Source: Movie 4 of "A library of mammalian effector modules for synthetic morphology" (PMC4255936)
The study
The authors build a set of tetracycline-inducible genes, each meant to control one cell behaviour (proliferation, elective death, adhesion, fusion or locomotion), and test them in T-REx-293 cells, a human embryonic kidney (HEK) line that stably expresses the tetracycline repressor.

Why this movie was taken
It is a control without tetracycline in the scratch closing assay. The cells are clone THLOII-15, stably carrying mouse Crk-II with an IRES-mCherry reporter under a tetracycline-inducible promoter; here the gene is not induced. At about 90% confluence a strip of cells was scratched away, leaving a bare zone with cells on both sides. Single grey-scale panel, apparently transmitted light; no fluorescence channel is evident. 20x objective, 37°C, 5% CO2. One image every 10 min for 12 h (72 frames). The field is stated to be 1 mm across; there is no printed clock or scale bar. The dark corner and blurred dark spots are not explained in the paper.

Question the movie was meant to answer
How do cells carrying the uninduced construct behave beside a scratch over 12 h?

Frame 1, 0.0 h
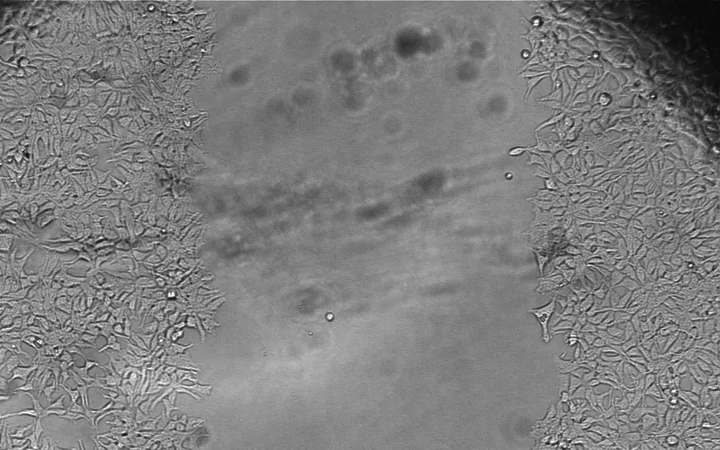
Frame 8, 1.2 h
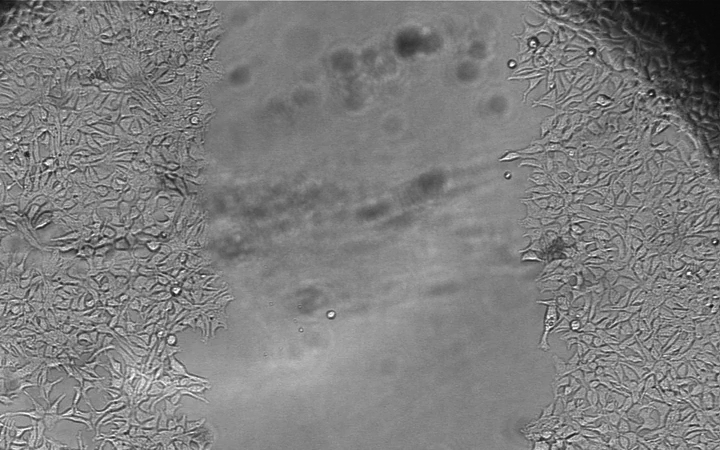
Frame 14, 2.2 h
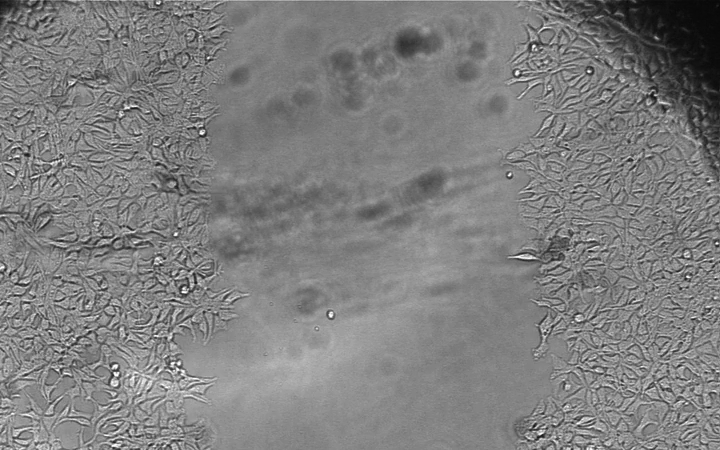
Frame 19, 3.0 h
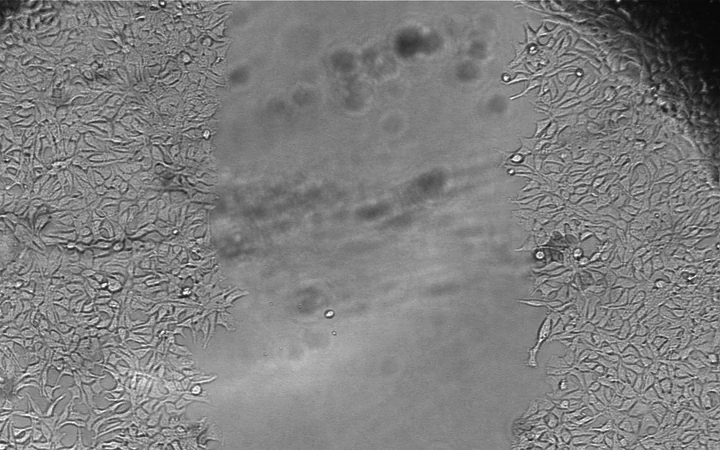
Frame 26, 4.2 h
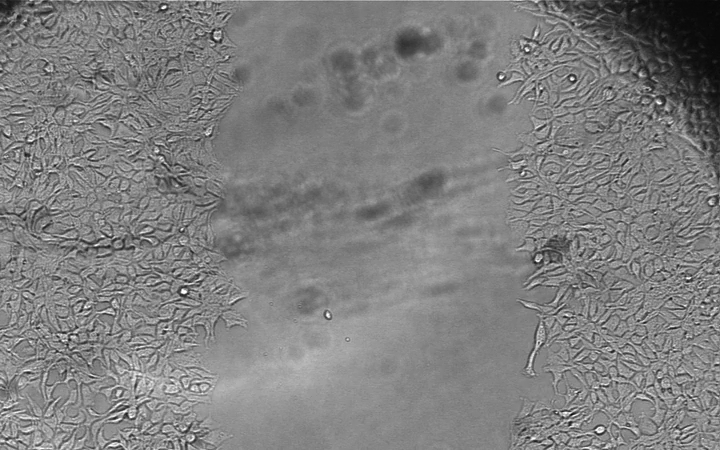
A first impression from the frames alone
The 'dark cluster' may be ordinary cells seen through a fixed shadow, not a cell aggregate. Seen: the dark patch keeps almost the same image position for 12 h while the margin advances past it and the cell outlines inside it change (meshwork at 0 h, faceted near 2.4 h, striped near 9-10 h, compact near 11.5 h). When margin cells reach blurred dark spots that were already in the gap, they also become dark and strongly outlined: at the upper margin above the cluster from about 10.8 h, and apparently at the opposite margin from about 6 h. Inference: an out-of-focus obstruction changes the illumination locally. The earlier notes treat the cluster as a biological landmark to which the lead cell is tethered; it may have no physical role. This would also explain the poor view of the long-rounded cell beside it. A real pile-up fixed to the substrate is not excluded.

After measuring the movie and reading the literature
Dark "cell cluster" is probably a fixed shadow
The dark clump at the scratch edge is most likely ordinary cells seen through a stationary shadow: it stays put for 12 h while its cell outlines change, and all 22 weaker shadows first seen over bare plastic in two movies stayed dark after cells covered them.

The tests that would settle this, moving the stage or condenser, refocusing and staining nuclei, cannot be run on a finished movie. The cluster also has cells over it from the first frame, so its identity as a shadow rests on resemblance and behaviour.

Is the dark clump on the right wound margin a knot of cells or ordinary cells under a shadow? It is one object in one movie. The image is stable to 0.15 px, and the patch keeps its centroid within about 2 px in 18 of 18 time bins while the neighbouring margin moves about 50-80 µm into the gap. Its outlines turn over as in open sheet, unlike static gap blobs. Tracked features leave (33 of 456) and enter (2 of 456) at rates inside the range of 18 ordinary sheet discs.

The best evidence comes from spots first seen over bare plastic, where no cell can cause them. By a fixed rule, 7 such spots in Movie 4 and 15 in Movie 5 are later covered by cells. All 22 remain darker than their surroundings, beyond the control range for covered areas without a spot, keeping about 81% and 87% of their darkness. Some then look faceted like the cluster. Wild-type Movies 2 and 3 have almost no such spots and no comparable cluster.

Several measurements go against a simple reading. None of the 22 covered spots is as dark as the cluster, though one uncovered gap blob is darker. The outlines in covered spots are not generally stronger than elsewhere: only 3 of 22 exceed the control range, so that part of the first reader's observation is narrowed to a few places and times. The cluster's time-averaged edge is sharper than that of gap spots, and a bright border persists near x=570. Debris close to the cell plane therefore remains possible.

I conclude that a fixed shadow is the likely cause (0.88), with debris at the cell plane (0.07) and a real pile-up (0.04) behind it. That the darkness is fixed in the image is seen; which surface carries the obstruction, and how cells shape its edge, are inferred. Whether the site tethers the lead cell was not tested.

The searched text and Figure 6 do not mention the patch. Fixed dust and shading are well known. The lesson is practical: dark patches in these two movies should not be used as biological landmarks.

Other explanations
1. Opaque debris, scratch or stain in or just below the cell plane: about 0.07. For: darker than all 22 covered spots; sharper time-mean edge. Against: moving cell texture is seen through it and no unusual fixed texture remains (0.24). It would still not be a cell aggregate.
2. Real multilayered pile-up fixed to the dish: about 0.04. For: fixed position; few tracked entries (2 of 456; but 3 of 18 sheet discs have as few). Against: texture turnover, exits 33 of 456 with only 2 of 18 sheet discs higher, smooth dark disc at the end. Nuclei cannot be followed for 12 h here, so the first reader's refuting test is unmet.
3. Clump carried with the sheet: below 0.01; centroid range about 2 px.
4. Camera, compression or registration artefact: below 0.01; no drift, no repeated frames, different spots in each movie.
Separate and untested: whether the site anchors cells or the lead cell. Advance was 35.5 px in the 240-259 row band, 57 in the bands either side, and -7 to 88 over all bands (the lowest are disturbed by a detached cell); no clear stall, but one site cannot settle it.

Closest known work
Nearest: PMC7308847 (opened by keyword), brightfield shading correction robust to dust, scratches and bubbles. Same: fixed transmitted-light artefacts superposed on specimens. Differs: slide scanning, no live wound margin.
PMC5472168, BaSiC (opened by keyword): fixed multiplicative illumination field, also for time-lapse; names dust as a common artefact. Differs: mainly smooth shading and fluorescence.
PMC7996888, PMC10752880 (abstracts only): wound and migration tracking in phase contrast; no such shadow mentioned in the text seen.
PMC4255936 (source, opened by keyword): no mention.
Left as new: only that these particular movies contain the artefact; no new biology.

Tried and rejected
"Covered spots become strongly outlined" as a general rule: rejected by controls (3 of 22 beyond the control 5th percentile; texture not raised).
"Exits exceed entries, hence anchoring or special flow": rejected; 33 and 2 of 456 lie within 18 sheet discs.
Optical flow: patch 0.79 px/frame, sheet 0.75-0.97, static blob 0.20; supporting only, as flow probably underestimates motion.
First front detector failed on blurred gap structures, replaced in a check. A larger tracking run returned nothing, repeated smaller.
Relative texture contrast in the patch (0.155) against sheet (about 0.11) varies too much between patches to use.
Nuclear tracking for 12 h is not possible at this resolution.

